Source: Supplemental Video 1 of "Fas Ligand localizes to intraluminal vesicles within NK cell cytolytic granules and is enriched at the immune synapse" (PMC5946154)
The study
The authors express fluorescently tagged Fas ligand (FasL), a membrane protein that can kill cells carrying its receptor Fas, in the human natural killer (NK) cell line YT. They ask where FasL sits inside the cell and how it behaves when the NK cell meets a target cell.

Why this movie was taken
It follows FasL and the actin cytoskeleton together in a living NK cell during contact with a target. YT cells stably express GFP-FasL (green) and were transfected with LifeAct-mApple, which labels F-actin (red). The targets, 721.221 human B cells lacking MHC class I, were added to the YT cells; no target-cell colour is included in this movie. Single panel, merge of red and green, live confocal time-lapse. 40 frames, about 20 s apart; the caption says 0 to 12 min after contact, while the printed clock (h:min:s) runs from 0 to about 13.5 min. No scale bar.

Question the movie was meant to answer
How are FasL and F-actin distributed in the NK cell during an encounter with a target cell, and does either distribution change over time?

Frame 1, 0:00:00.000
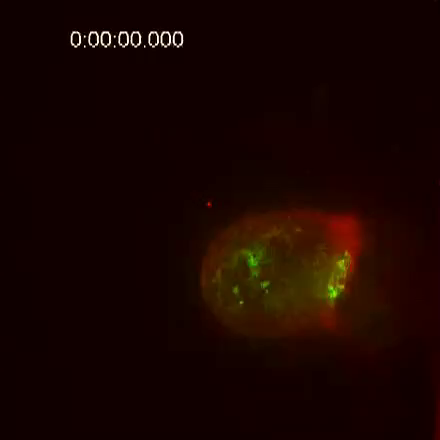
A YT natural killer cell appears to be already engaged with a target and polarized toward it. One face is flattened, and LifeAct-mApple shows F-actin massed at both edges of that face, much more heavily at one edge, while the cortex around the rest of the cell is thin. The 721.221 B cell is unlabelled, so I infer that it lies against this face; without MHC class I it gives the NK cell little inhibitory signal.

In NK synapses generally, activating receptors and integrins drive actin assembly into a peripheral ring that spreads and holds the contact, and microtubules carry secretory organelles toward it. FasL kills by engaging Fas on the target, so it must be exposed at the NK surface. Whether it travels with the lytic granules or in separate vesicles has been debated.

Here GFP-FasL occupies two places: a dense, patchy band at the flattened face, lying between the actin-rich edges, and an irregular cluster with scattered spots deep in the opposite half, probably vesicles or Golgi-related membrane. The band could be FasL in the plasma membrane or vesicles docked just beneath it; this image cannot separate them. Since FasL is at the front from the start, the movie can test whether that pool persists and whether the rear pool joins it.

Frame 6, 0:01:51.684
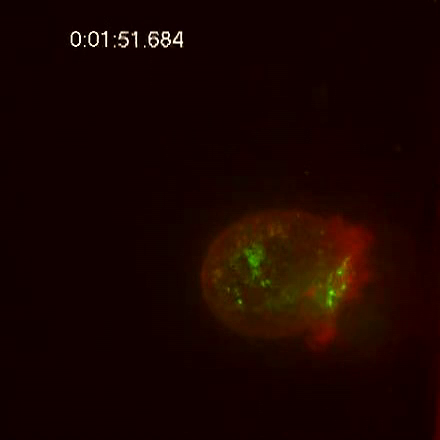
The NK cell is remodelling the actin at its front while the cell body stays in place. During the first 45 s or so the front changes little. After that, the LifeAct-mApple-rich mass at the larger edge loses its smooth outline, pushes forward as ragged ruffles and spreads along the face, while the smaller edge roughly doubles its F-actin and grows into a lobe projecting from the side of the cell. Total F-actin at the front hardly changes, so this is mostly redistribution, probably by local turnover: branched, Arp2/3-driven assembly as in other lymphocyte synapses, with loss elsewhere. It could help the cell spread over a target that we still cannot see.

F-actin now lies ahead of much of the GFP-FasL band, so FasL sits at the base of the protrusions rather than at their tips. By 1:51 a small F-actin patch also appears on the cytoplasmic side of the band, so actin borders the FasL in front and behind. The band keeps its tilt but resolves into more discrete spots, with about a fifth less spot signal. Clustering, vesicle turnover or a change in focal plane could each do this; uniform bleaching is unlikely because the rear cluster stays bright. That cluster has not moved forward, so nothing yet shows the rear pool supplying the front.

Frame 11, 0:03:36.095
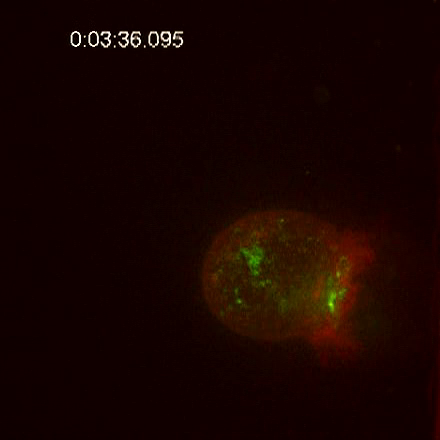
The NK cell shifts actin from the originally larger edge to the opposite side of the FasL zone, probably while spreading around the target. The side lobe changes most: from about 2:30 it broadens and turns forward, and by 3:36 it is a wide, ragged fan. The originally larger edge thins into irregular forward projections and loses roughly 40% of its F-actin over this interval, so the two sides now carry similar amounts while the total falls only slightly. Fresh assembly at the lobe with disassembly opposite would explain this, as could protrusions moving through the focal plane. A faint haze ahead of the front could be the target's autofluorescence, but its outline is unclear.

GFP-FasL does not follow these protrusions outward. It gathers from a long band into a bright, shorter streak nearer the lobe, with dimmer spots toward the originally larger edge; its total spot signal is unchanged, so this pool is being concentrated rather than lost. The F-actin patch just behind it grows to a peak near 2:30 and is still present. The rear cluster holds its place, and no spots can be traced from it to the front, which favours local retention or clustering over bulk delivery, though small vesicles could be missed at 20 s intervals.

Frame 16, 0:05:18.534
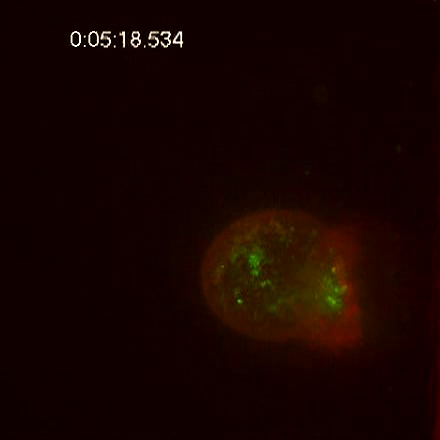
The NK cell is passing from ragged protrusion to a more compact actin front, and the front has begun to lose both F-actin and FasL. The side lobe loses its spikes within about 20 to 40 s and becomes a blunt, forward-facing shoulder. The opposite edge draws in its projections by about 4:37 and keeps only about half the F-actin it had at 3:36, whereas the shoulder loses little until the end of the interval. Total front F-actin falls by about a third while the signal in the cell body is nearly steady, so bleaching alone does not explain it. Less branched assembly, with disassembly or myosin contraction, could. Slight defocus may exaggerate the smoothness. Seen side-on, actin-rich edges around a thinner zone ahead of FasL fit a peripheral ring, though one plane cannot prove one.

GFP-FasL stays in that central zone, but its streak loosens into a broader patch of spots extending a little back into the cytoplasm, which suggests that at least some of it is in vesicles beneath the membrane. Its spot signal drops by about 40%, with the brightest spots dimming after 4:37; the rear cluster drops only about 15%. Dispersal, fusion with the membrane, internalization or spots leaving the plane could cause the difference. The actin just behind the patch fades. The rear cluster stays put, with no visible forward traffic.

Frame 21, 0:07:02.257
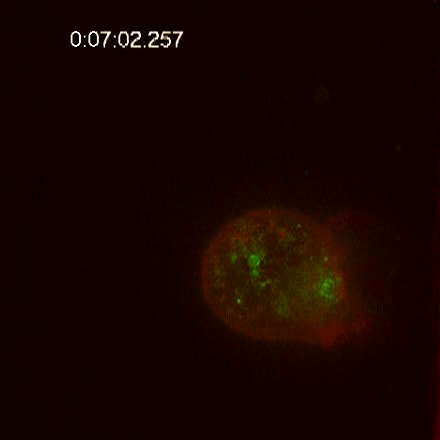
The NK cell is dismantling most of the actin at its front while keeping a focused FasL cluster there. Between 5:39 and 7:02 LifeAct-mApple fades on both sides together: the originally larger edge, already weak, is mostly gone by about 6:20, and the shoulder opposite shrinks to a small knob with a faint forward extension. Front F-actin falls by about two thirds in this interval, while the rear cortex and cell body keep their signal, so bleaching cannot explain the loss. Net depolymerization as spreading ends is likely, though protrusions leaving the focal plane could contribute. A faint arc ahead of the larger edge may be a thin actin sheet around the target, or the target itself.

GFP-FasL contracts from a loose patch into a compact, rounded cluster of spots just behind a thin remaining actin strip, with haze extending into the cytoplasm. It also moves back slightly as the front withdraws. This strengthens the case for vesicles gathered beneath the membrane, perhaps around a centrosome docked there, which is unlabelled; in cytotoxic T cells, granules and centrosome are delivered to membrane depleted of actin (PMC4448150). FasL therefore does not need the heavy actin edges to stay in place. The rear cluster keeps its brightness and position.

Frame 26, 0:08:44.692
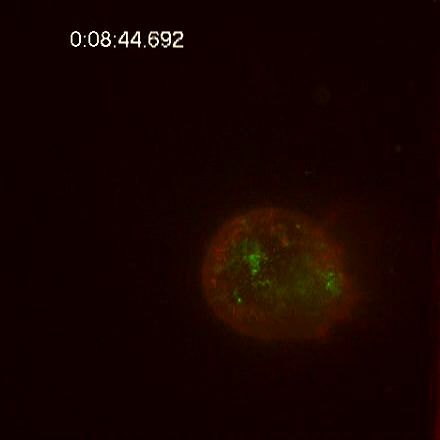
The NK cell keeps winding down its actin front while F-actin begins to build in the cortex elsewhere, and the FasL pool at the front thins further. The LifeAct-mApple knob and its forward extension shrink from about 7:20. A low, dim bulge replaces them, filling the space between the knob's remnant and the FasL, so the front looks rounder and less sharply edged. From about 8:03 patches appear inside the rear cortex and inside the flank nearest the originally larger edge, and the rear cortex brightens by about a quarter although the cell body does not. Actin or its regulators freed from the front could be reused there; a small focus shift could also contribute.

The front GFP-FasL cluster holds its compact form until about 7:43, then loosens into a smaller, dimmer group of spots close to the front edge, and the haze behind it weakens. It loses about 40% of its spot signal, while the rear cluster, still in place, loses much less, so bleaching alone is a poor explanation. Vesicles could be dispersing, fusing with the membrane, being internalized or leaving the focal plane; fusion would deliver FasL to the surface, but no such event is resolved. No spots visibly travel from rear to front, so the loss there is not visibly replenished.

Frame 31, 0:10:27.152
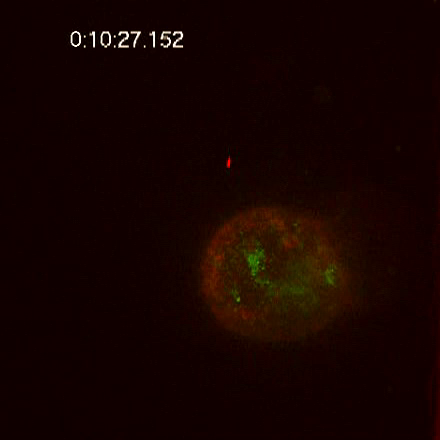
The NK cell has nearly lost its polarized actin front, and its remaining F-actin now lies mainly in the cortex of the flanks and rear. The low bulge flattens, and a LifeAct-mApple patch beside the front FasL, still clear at 9:46, is weak by 10:27. A thin, faint spike reaching forward from the flank nearest the originally larger edge, perhaps a retraction fibre, is also no longer clear. The actin patches already present inside that flank and near the opposite rear flank enlarge from about 9:25, and the rear cortex brightens by a further 15% while the cell body does not. F-actin is therefore being redistributed as well as lost, perhaps as the synapse relaxes and cortical assembly resumes elsewhere. The patches could also be folds of the upper or lower membrane.

The front GFP-FasL pool now holds steady as a small cluster at the membrane, so what remains of it outlasts nearly all of the heavy actin around it. The rear cluster stays bright and stationary. Haze lies between the two pools throughout, and only in the last frame, which is also the sharpest and noisiest, does part of it look like a band. No spots visibly move along it, so it is not evidence for transport in either direction.

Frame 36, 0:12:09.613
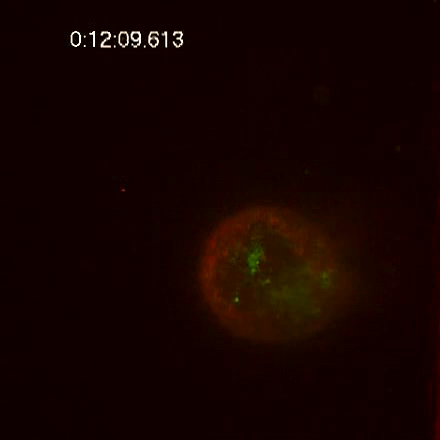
The NK cell now keeps its F-actin mainly in a cortical crescent around the rear and adjoining flanks, while its front FasL pool runs down again. The internal actin patch near the originally larger edge stays distinct until about 11:08, then loses its shape, and the patch near the opposite rear flank merges into the cortical band. They could be transient cortical assemblies or membrane folds. The front does not rebuild its heavy edges, so the early spreading response has not restarted, although the unlabelled target may still be attached.

The front GFP-FasL cluster stays recognizable to about 11:08, then dims to a few spots by 12:09, losing more than half its spot signal over the interval. The rear cluster stays in place but also loses about a third, and the image softens at 10:47, so part of the fall is shared bleaching or blur. The front's extra loss could be release to the surface, internalization, dispersal or focal drift. Between the pools lies only a broad, featureless haze, which could be out-of-focus vesicles or membrane and shows no route. The rear pool still does not visibly resupply the front.

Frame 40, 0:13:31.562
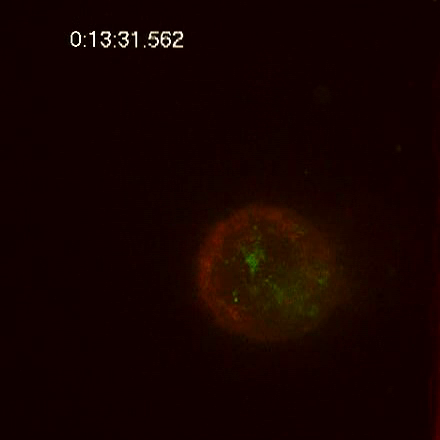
The NK cell settles into a nearly round, weakly polarized state. Its F-actin stays in the cortical crescent around the rear and flanks, with no new heavy edges at the front, so the actin burst of early contact has not restarted. Whether the target is still attached cannot be seen.

FasL spreads out more at the front: the small cluster there holds until about 13:11, then dims into scattered spots. From 13:11 the haze between the two pools resolves into fine spots, with another faint patch nearer the front. This makes a vesicular or tubular FasL compartment more likely than diffuse membrane signal, although a focus shift could have revealed it. The spots cannot be followed between frames, so a link between the pools remains unproven.

The rear cluster stays in place without clear further loss. Across the movie, actin polarity is transient: front F-actin is down by about 80% at 7:02. FasL is at the front from the first frame and starts to decline with the actin after about 4 min, but a compact remnant outlasts nearly all of that actin before it scatters, without visible resupply from the rear.

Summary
An NK cell attaches to a target by assembling F-actin at the contact, and FasL must be exposed there to engage Fas. In this YT cell, the flattened front already carries LifeAct-mApple-rich edges with a GFP-FasL band between them at 0:00; a second FasL cluster lies in the rear half. From about 0:45 to 3:36 the actin edges become ragged protrusions and actin shifts from the larger edge to the opposite lobe, probably while spreading over the unlabelled target; FasL stays at their base and gathers into a streak. From about 4 min front actin and front FasL both decline. By 7:02 about 80% of front F-actin is gone, and from about 8:03 F-actin builds in a crescent around the rear and flanks. The remaining front FasL is a compact cluster at 7:02, probably vesicles beneath the membrane; it shrinks, holds from 8:44 to 10:27, and scatters by 13:31. The rear cluster stays in place, and no spots visibly travel from it to the front. The cell ends nearly round, consistent with a relaxing synapse, although target detachment cannot be seen.

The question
The movie answers this partly. Both distributions change. F-actin is concentrated at the front edges at 0:00, protrudes around the FasL zone at 3:36, is greatly reduced there by 7:02, and lies mainly in the rear and flank cortex at 10:27 and 13:31. FasL occupies a front pool and a rear cluster from the first frame. The front pool is concentrated without loss up to 3:36, falls by about 40% by 5:18, and ends about 90% down. The rear cluster falls only about 40%, much like the whole cell's GFP signal, so bleaching could explain the rear but not the front. The movie cannot show how FasL first reached the front, whether it is exposed at the surface, or where the contact boundary lies. One cell in one plane leaves focal drift possible. In the study's companion movie, with the target labelled and still in contact, the FasL band at the interface persists to 13 min with a loss of about 40%, so the run-down seen here is not a fixed course.

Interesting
A compact FasL cluster remains at the front after the heavy actin edges fade (7:02 to 10:27). In cytotoxic T cells, the centrosome and granules are delivered to actin-depleted membrane (PMC4448150), and returning actin ends secretion (PMC7890359); here the front actin does not return. Microtubules or membrane tethering may hold the FasL. I am fairly sure of the order, but not the mechanism. Adding latrunculin or nocodazole after contact, with the centrosome labelled, would test this.

The rear FasL cluster stays put while the front pool declines. It may be Golgi-associated or a reserve not mobilized by this contact. In the companion cell the front FasL overlaps CD63, which suggests lysosome-related vesicles there, but the rear cluster here has no such label. I am confident that it stays, but unsure of its identity. Golgi and lytic-granule markers, with photoactivatable FasL in the rear pool, would reveal its identity and any export.

Cortical F-actin becomes strongest opposite the former contact (10:27 to 13:31), brightening there while the cell body fades. The cell could be reversing polarity before detaching, or its rear cortex could be contracting. I am moderately sure of the pattern, since focus may contribute. Volumetric imaging with labelled myosin II and targets would test both.

